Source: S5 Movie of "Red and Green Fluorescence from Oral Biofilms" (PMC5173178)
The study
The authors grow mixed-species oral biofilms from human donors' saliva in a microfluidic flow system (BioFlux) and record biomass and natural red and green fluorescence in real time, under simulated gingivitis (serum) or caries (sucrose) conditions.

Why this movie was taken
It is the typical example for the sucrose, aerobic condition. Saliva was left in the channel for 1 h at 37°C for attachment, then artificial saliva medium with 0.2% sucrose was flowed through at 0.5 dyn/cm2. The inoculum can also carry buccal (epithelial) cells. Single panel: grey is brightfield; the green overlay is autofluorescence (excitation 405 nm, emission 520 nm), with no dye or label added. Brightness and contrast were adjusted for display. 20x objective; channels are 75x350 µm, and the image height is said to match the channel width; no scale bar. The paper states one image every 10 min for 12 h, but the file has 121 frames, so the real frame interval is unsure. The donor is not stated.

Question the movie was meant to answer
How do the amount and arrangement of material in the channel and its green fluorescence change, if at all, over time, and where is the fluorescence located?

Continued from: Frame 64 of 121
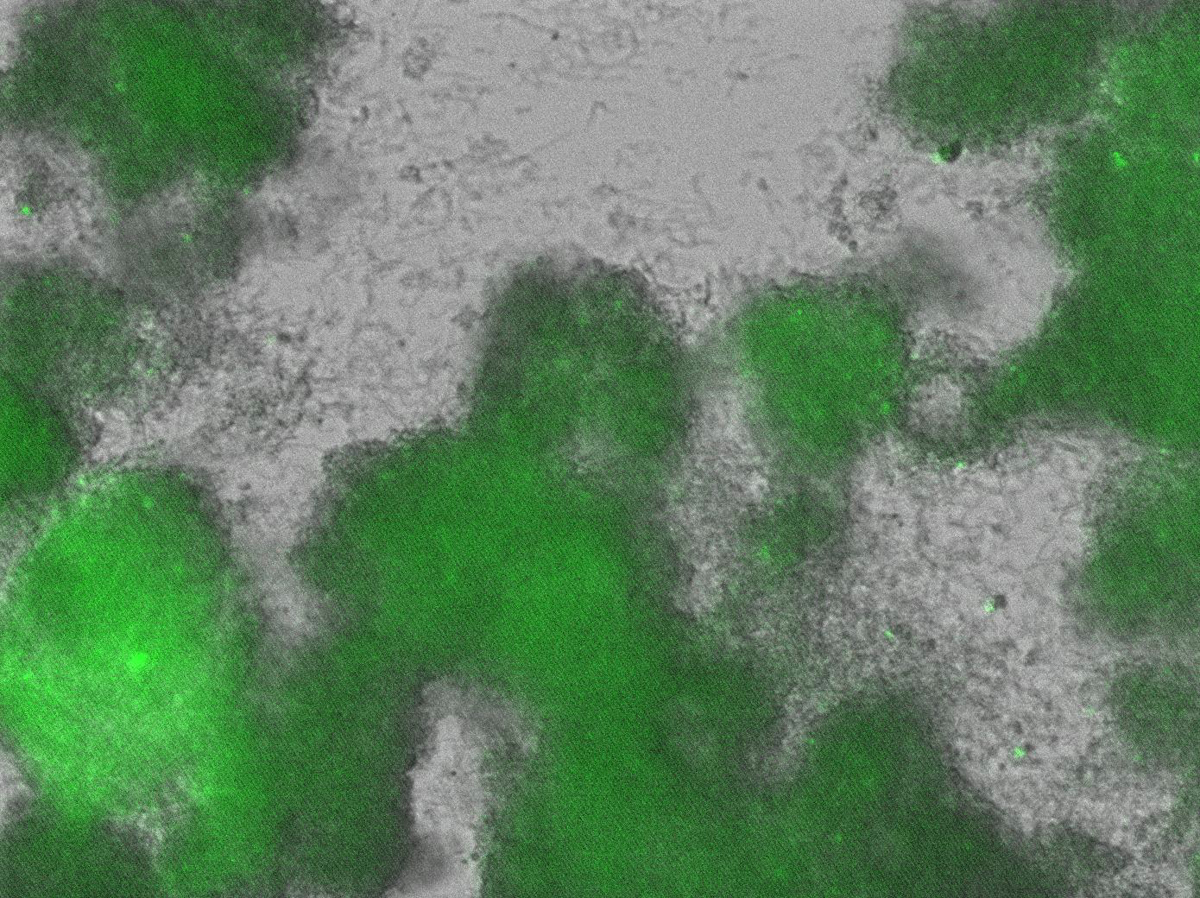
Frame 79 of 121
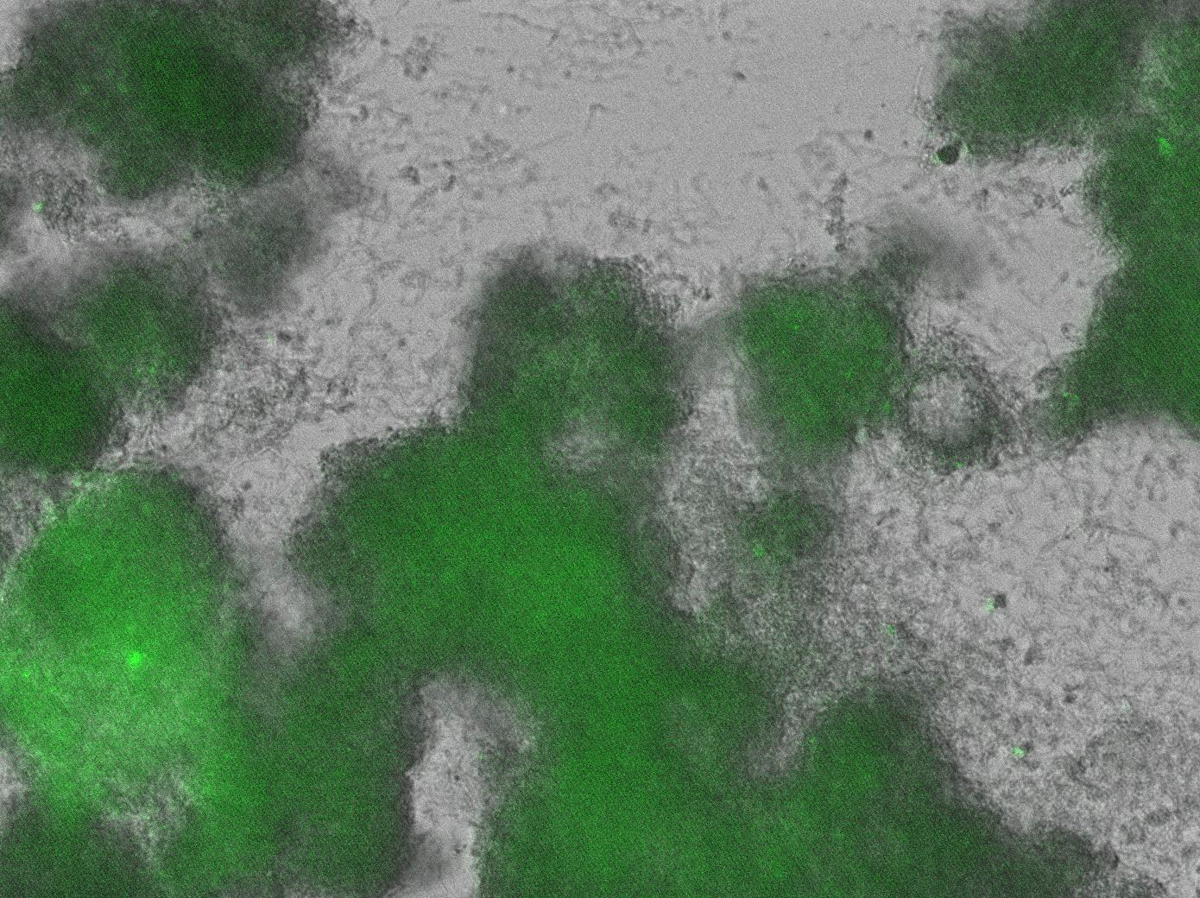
The biofilm settles after one last slip, and both movement and visible growth then nearly stop. By frame 65 the lower downstream masses have gone, exposing sparse cells and chains, while the upper downstream mass and its fluorescent particle have moved about 20 µm downstream. Small upstream lobes also advance.

From then to frame 79, the masses, carpet particles and nearly all wall chains keep their places, with no obvious new masses. Even exposed chains barely lengthen, although the early looped strand more than tripled its span in five frames. Flow may have weakened or been diverted by a blockage, leaving cells short of nutrients and letting acid from sucrose fermentation build up; neither flow nor pH is shown. A stable arrangement under continued flow could explain the stillness, but less readily the growth arrest.

Diffuse autofluorescence dims by about a quarter in the upstream oval and central mass and by half in the upper upstream mass, mostly by frame 75, without matching biomass loss, so removal cannot explain this decline. Red emission from the same field, in the companion recording, falls as well, so flavin reduction as oxygen falls would not be a complete explanation; photobleaching, illumination or a broader metabolic shift is possible. The oval remains brightest.

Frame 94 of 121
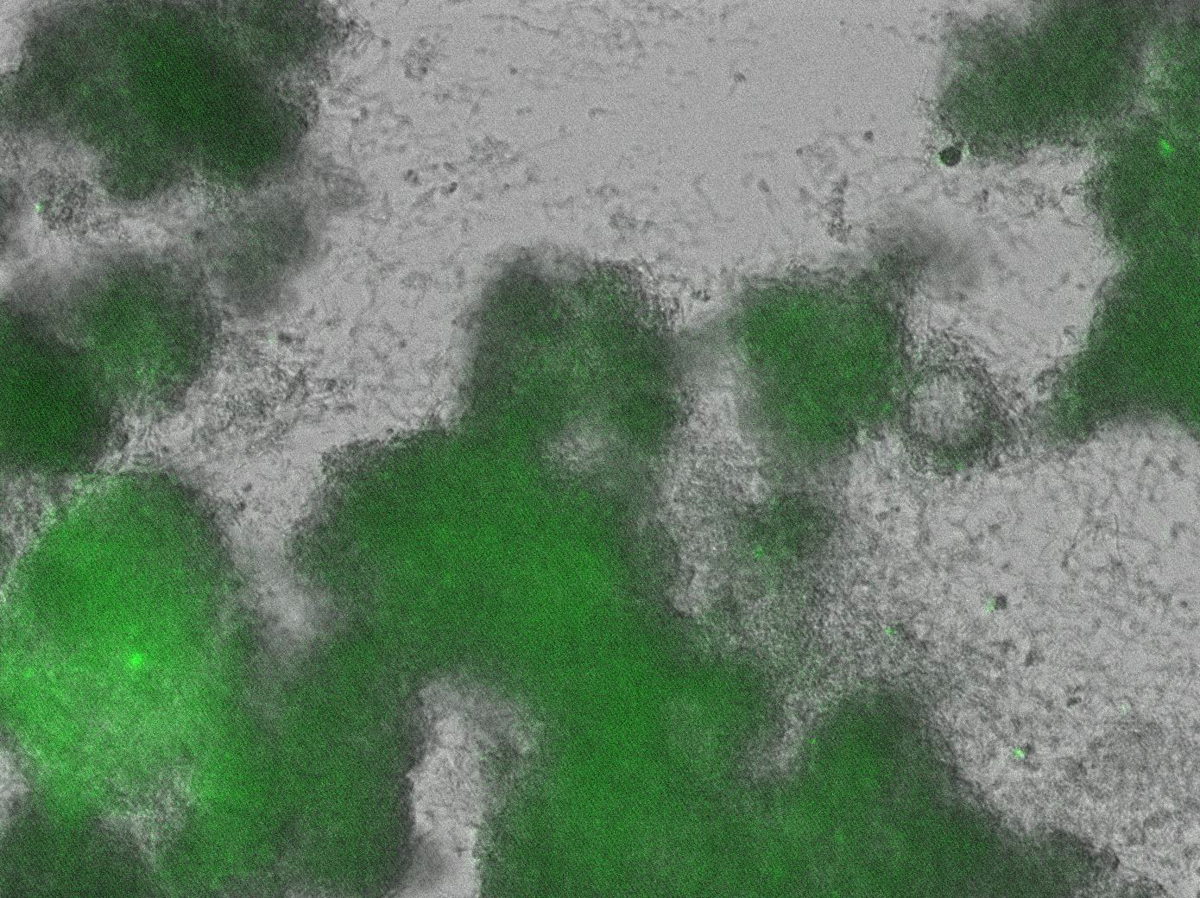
The biofilm remains arrested: neither sloughing, recapture nor clear growth changes its architecture over these 15 intervals. The thick masses keep their outlines, the open lanes and lower gap stay clear, and the carpet's fluorescent particles and the ring-shaped structure hold position. Loose material is not wholly still: small specks and strands on the exposed wall differ slightly, a round speck shows for frame 85 only, and another at the foot of a short chain cluster shifts at frame 88 and is gone at frame 89. Some residual flow or cell movement is therefore likely.

The long standstill makes a brief pause between slips less likely. Exposed wall cells have room to spread yet still do not fill it, which fits nutrient shortage or acid stress, perhaps after flow weakened or bypassed this region. The cells could be alive but inactive; viability, flow and pH are not shown.

Diffuse autofluorescence is now nearly steady, so the earlier decline has largely levelled off. The emitters may have reached a stable redox or metabolic state, though bleaching that approaches a plateau would look similar. The upstream oval stays brightest without visible thickening, so its difference from its neighbours is persistent, probably reflecting composition or local state.

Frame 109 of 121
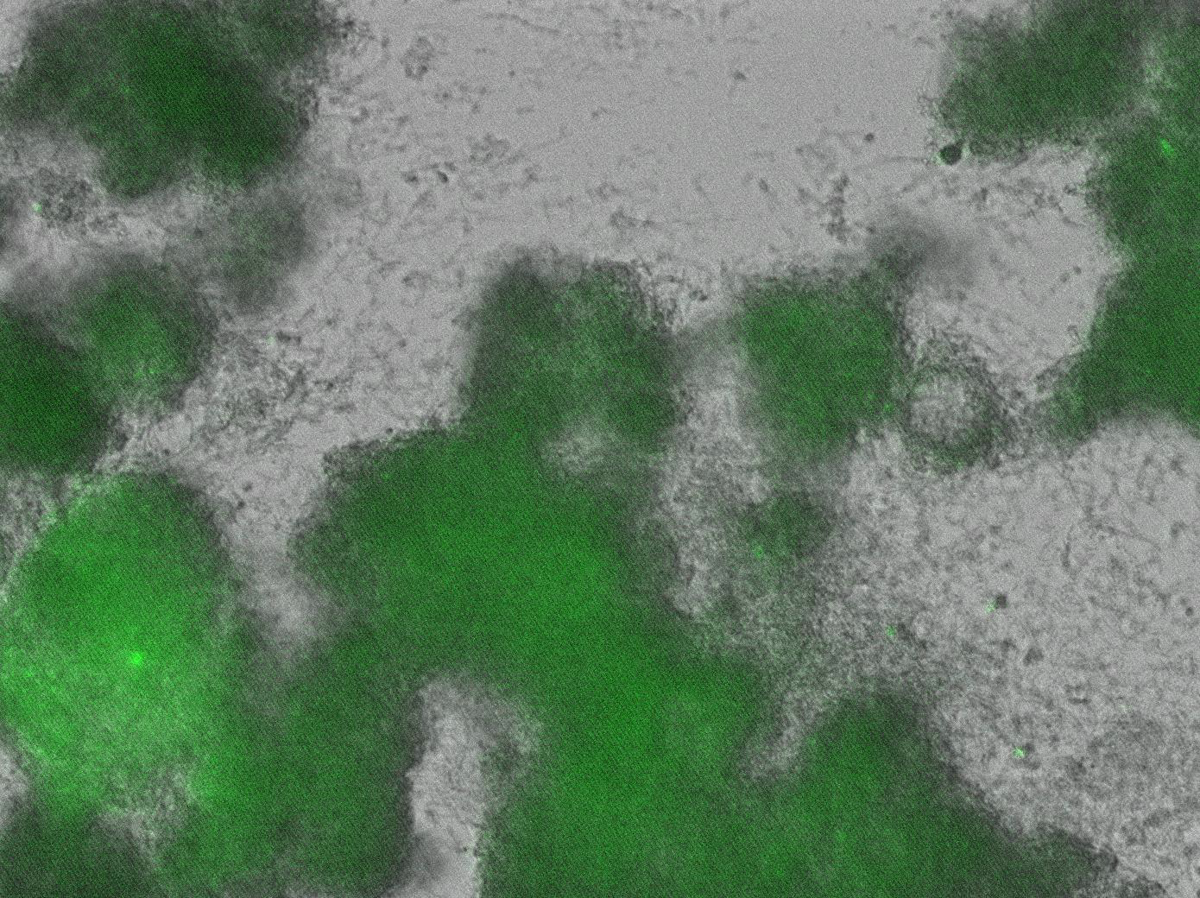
The biofilm stays arrested: no mass sloughs, lodges or visibly grows, and the oval's embedded particle, the ring-shaped structure and the carpet's particles all hold position. Only a few specks on the exposed upper wall shift or fade, so loosely held cells may still turn over slightly while the glucan-rich bulk, if that is what binds it, stays intact. Since frame 65 the standstill has lasted about 44 frames, over four hours if the file spans the stated 12 h. That is ample time for the division seen earlier, so the wall cells are probably limited by nutrients or acid rather than space, though neither is measured.

Diffuse autofluorescence stays with the thick masses. It drifts down slightly to about frame 105, then steps up by roughly 10–20% between frames 106 and 108. The step occurs in all the masses together and faintly over the carpet and bare wall, so a change in illumination or background is likelier than renewed metabolism. The oval remains brightest and the thin carpet nearly dark. Neither metabolic recovery nor continuing loss of emitters is therefore established, and the signal alone cannot show whether the cells are alive.

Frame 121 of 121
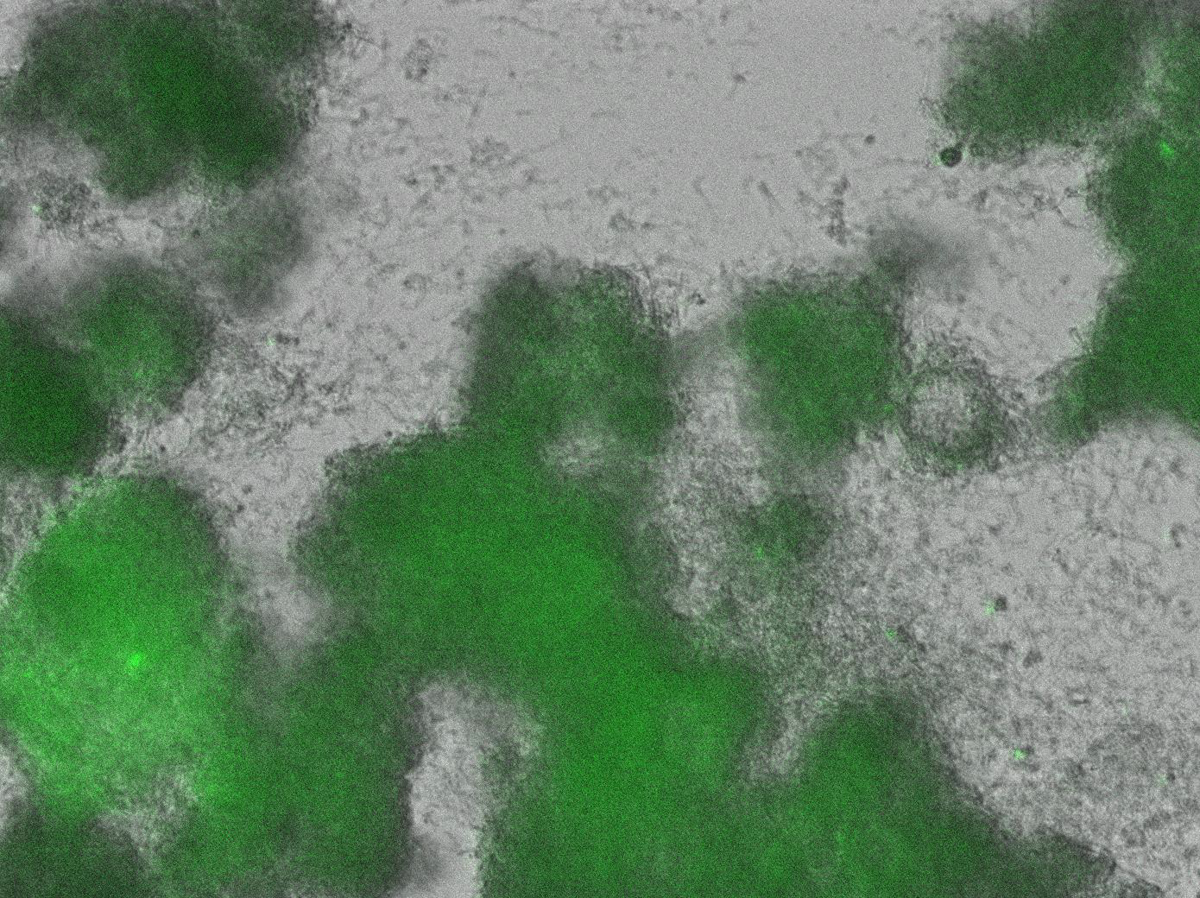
The biofilm ends the movie still arrested: thick masses, open lanes, the ring-shaped structure and the carpet's particles keep their places, with no visible sloughing, capture or growth. On the exposed upper wall, a few short rods and specks disappear while others appear beside the central mass, so loosely held cells still turn over slightly. Residual flow or bacterial movement could do this, which makes a completely still channel less certain, but the sparse cells still do not fill the open wall. Nutrient shortage or acid stress remains the likeliest, untested reason.

Diffuse autofluorescence shows no clear trend beyond frame-to-frame fluctuation. It remains in thick biomass, strongest in the upstream oval, while the thin carpet is nearly dark apart from its particles. Over the movie, signal appeared after biomass thickened and largely moved or vanished with it, but the later dimming and the persistently brighter oval show that amount alone does not set brightness. Composition, redox state or bleaching probably contributes, and the emitter remains unidentified.

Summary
Salivary bacteria colonise the wall, divide and cohere, probably through sucrose-derived glucan, until the biofilm's bulk outgrows its attachment. Flow then tears it off and residual cells help catch drifting pieces. Times assume 121 frames span 12 h; with 10 min intervals they would be about 1.7 times longer.

- Frames 1–16 (0–1.5 h): sparse cells and squames; some loose material washes away and fixed specks enlarge.
- Frames 16–42 (1.5–4.1 h): chains lengthen and buckle, compact microcolonies widen, and both merge. Diffuse autofluorescence appears faintly near frame 35 (3.4 h).
- Frames 47–58 (4.6–5.7 h): sheets slough, lodge and slide within single intervals, often leaving a basal carpet.
- Frames 59–63 (5.8–6.2 h): biomass jams much of the field, then tears away, and part of the long-held base slides too.
- Frames 65–121 (6.4–12 h): sliding, capture and visible growth nearly stop, though a few specks still move; autofluorescence dims until about frame 75, then levels off apart from a small field-wide step near frame 107.

Flow, pH and viability are not shown, so nutrient shortage or acid arrest remains a guess.

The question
Biomass rises from scattered cells (frame 1) to a joined community (frame 42), then fluctuates through sloughing and recapture (frames 47–64) before settling into separated masses and open lanes (frames 65–121). Diffuse green autofluorescence follows biomass thickening, appearing near frame 35 and becoming clear by 40–42. It lies mainly in thick masses and moves with them; thin carpets and isolated chains stay nearly dark (frames 47, 51, 64, 121). Bright points also mark particles, some present from frame 1.

The movie answers location and timing clearly, but amount only partly: thickness is not measured, display was adjusted, and one field of one run cannot separate local growth from import or identify the emitter.

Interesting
1. The biofilm fails in layers. Thick masses tear away while a carpet and its particles stay fixed (frames 51–55), and a pore in the base holds its place from frame 47 to 62 as masses come and go. This suggests cohesion between layers is weaker than basal attachment, until part of the base appears to slide about 90 µm at frames 63–64. Confidence is high for the residual layer, moderate for the mechanism. Confocal stacks with a glucan stain, stepped shear, and glucanase treatment or glucosyltransferase mutants would test it.

2. Growth stops with open wall available. Exposed cells barely spread after frame 65, which could mean nutrient or acid limitation after flow fell or bypassed the region. Confidence is high for the standstill, low for its cause. Tracer beads, a pH sensor and viability stains, then restored flow or buffered medium, would separate these.

3. Brightness is not set by thickness alone. The upstream oval outshines dense neighbours from frame 64 to 121. A companion recording of red emission from this same field shows the oval brightest there too, and red is weak in some masses that are strongly green (frame 60), so composition probably differs between masses. Red also falls during the dimming, which flavin reduction would not fully explain. Confidence is high for the difference, low for its source. Spectral or lifetime imaging, oxygen shifts, FISH, and a bleaching control comparing fields exposed less often would test it and help explain the dimming.

